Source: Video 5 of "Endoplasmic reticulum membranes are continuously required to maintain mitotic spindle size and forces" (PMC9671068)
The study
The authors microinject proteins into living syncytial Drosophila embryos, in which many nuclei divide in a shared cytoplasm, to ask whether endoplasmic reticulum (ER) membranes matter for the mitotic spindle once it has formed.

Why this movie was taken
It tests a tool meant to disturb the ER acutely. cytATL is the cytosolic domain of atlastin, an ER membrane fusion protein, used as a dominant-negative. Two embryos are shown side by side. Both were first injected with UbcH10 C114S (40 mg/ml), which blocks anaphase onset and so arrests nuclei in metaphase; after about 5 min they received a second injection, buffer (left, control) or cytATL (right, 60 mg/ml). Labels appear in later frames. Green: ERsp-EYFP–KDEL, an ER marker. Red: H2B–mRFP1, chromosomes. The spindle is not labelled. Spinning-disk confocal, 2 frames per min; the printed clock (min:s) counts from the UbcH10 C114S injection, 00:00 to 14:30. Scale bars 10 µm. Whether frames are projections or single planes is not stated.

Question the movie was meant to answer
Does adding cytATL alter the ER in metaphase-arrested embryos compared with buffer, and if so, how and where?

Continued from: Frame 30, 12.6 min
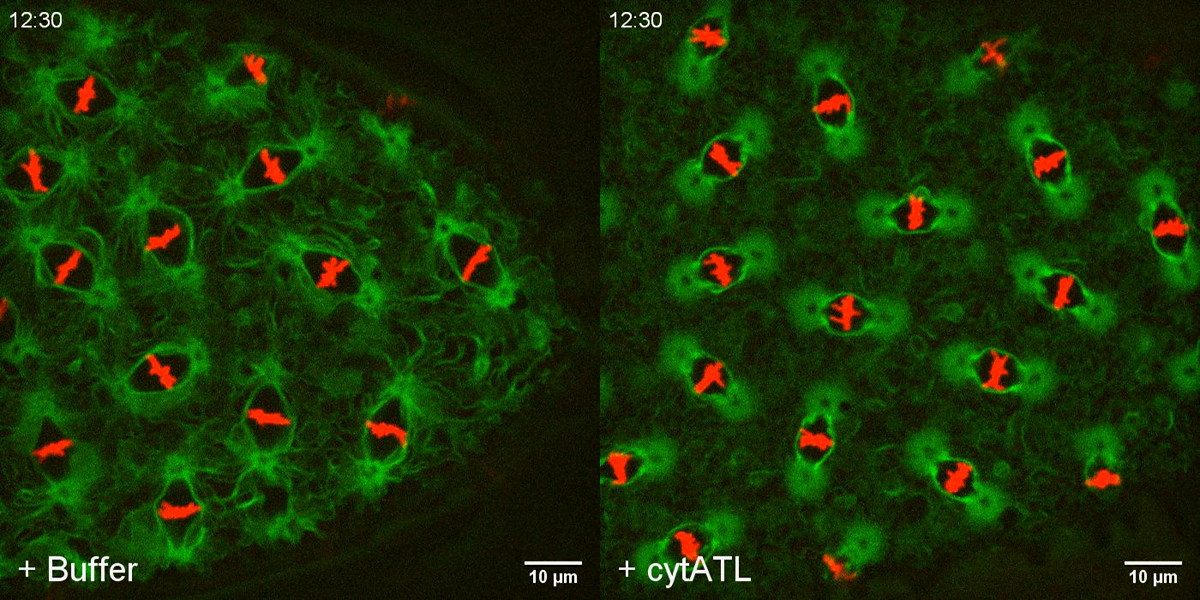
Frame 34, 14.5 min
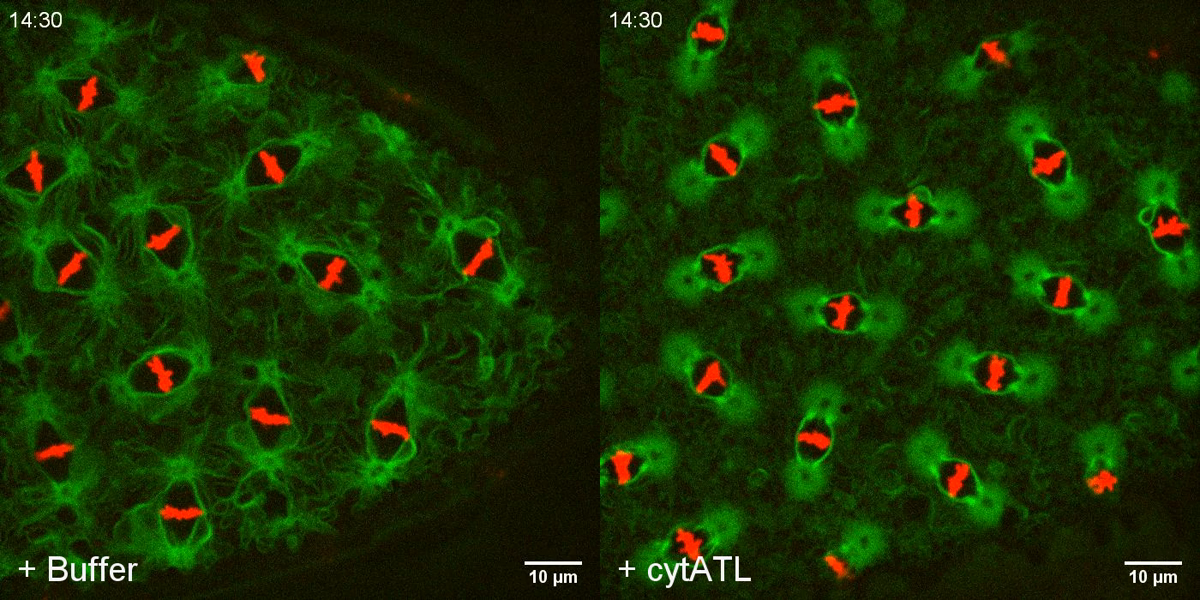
Control spindle envelopes are still remodelling late in the arrest, while the cytATL layout holds. In several control spindles, KDEL-marked outer layers lift off the inner rim and form loops near the poles, while the clear zones inside hardly change in size. Probably the inner membrane stays against the spindle, leaving slack in the outer layers. The cytATL embryo also has a few such loops, including one enlarging at its edge, so loop formation alone is not specific to blocked fusion. Prolonged arrest explains little of the cytATL shrinkage: since 5:00 its clear zones have gone from about 46 to 24 µm², control's from about 43 to 38.

What also separates the embryos is the ER beyond the envelope: control keeps radiating, curling strands, whereas cytATL has rounded polar collars and fine haze with few strands. The contrast between collar and cytoplasm has roughly doubled in the cytATL embryo since 5:00 and risen only modestly in control. cytATL therefore probably disrupts the peripheral network first and most visibly, and the envelope then closes in, though one embryo each and a lumenal marker limit that conclusion.

H2B shows compact midzone plates that hardly tighten further in either embryo, without sister separation, so the arrest lasts to the end.

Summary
In these syncytial embryos, ER and chromosomes reorganise together as nuclei enter mitosis. At 0:00, nuclei are rounded and ER forms an irregular mesh between them. By 4:30, chromosomes have condensed and KDEL-marked ER forms a rim around each spindle region, polar caps and strands in the shared cytoplasm. UbcH10 C114S then holds the chromosomes at the midzone: plates tighten in both embryos but no sister sets separate through 14:30.

At 5:00, just after the second injection, both embryos keep this layout. By 6:30 the cytATL embryo has lost most of its bright polar and peripheral strands. From about 7:00 its collars hold or gain signal while the cytoplasm dims, and its clear zones shrink; by 10:30 its ER is mainly rounded polar collars, a thin spindle rim and fine haze, and the shrinkage slows toward 14:30. Control keeps radiating, curling strands while its envelopes remodel. Probably cytATL blocks atlastin-mediated fusion, so detached tubules are not rejoined and microtubules hold or collect membrane at the poles. The spindle envelope persists but is not spared: it closes in on the chromosomes.

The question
Yes: after cytATL, the ER differs clearly from both its own 4:30–5:00 baseline and the buffer control. Between spindles, distinct KDEL-marked strands give way to haze with few curved remnants; at the poles, radiating caps become smooth, rounded collars whose contrast with the cytoplasm roughly doubles; around spindles, the rim persists but its clear zones shrink from about 46 to 24 µm², against about 43 to 38 in control. The 10:30 and 14:30 frames show this best, and control at the same times argues against arrest, injection or bleaching alone.

The movie answers whether and where clearly, but how only partly. Lumenal KDEL cannot prove fragmentation, although a similar atlastin fragment does break up a formed network in frog egg extract [PMC5021524]. There is one embryo per condition here, though companion movies of this study repeat the collars, the haze and the control's strands. Buffer does not control for concentrated protein.

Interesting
First, cytATL collars stay round around dark centres, probably centrosomes, after their strands disappear, and they brighten as the cytoplasm dims. Polar retention may therefore need microtubules more than network continuity; in other fly embryo work, polar ER protein needs astral microtubules but is largely independent of dynein [PMC6932760]. I am confident of the pattern, not the mechanism. Removing astral microtubules after cytATL, and photobleaching collars, would test it.

Second, cytATL clear zones nearly halve by 14:30 while the outer edges of the collars stay fixed and their dark centres draw together only by about a tenth. Membrane therefore advances on the chromosome side of each centrosome. The spindle is unseen here, but in the companion movie with labelled tubulin, cytATL spindle bodies shorten by about a quarter between centrosomes that hardly move, so the spindle body may be drawing away from its poles. I am confident of the shrinkage; whether ER pushes in or fills space the spindle leaves is open. Faster imaging of tubulin and ER together, with a dimerisation-defective cytATL control, would show which moves first.

Third, late in the arrest, outer envelope layers form loops in control and in a few cytATL spindles. Buffer-injected spindles in the companion movie form them too, so prolonged arrest may leave excess membrane around the envelope without any ER perturbation. Loops are clear; their cause is a guess. Volume imaging and electron microscopy across arrest durations could test it.

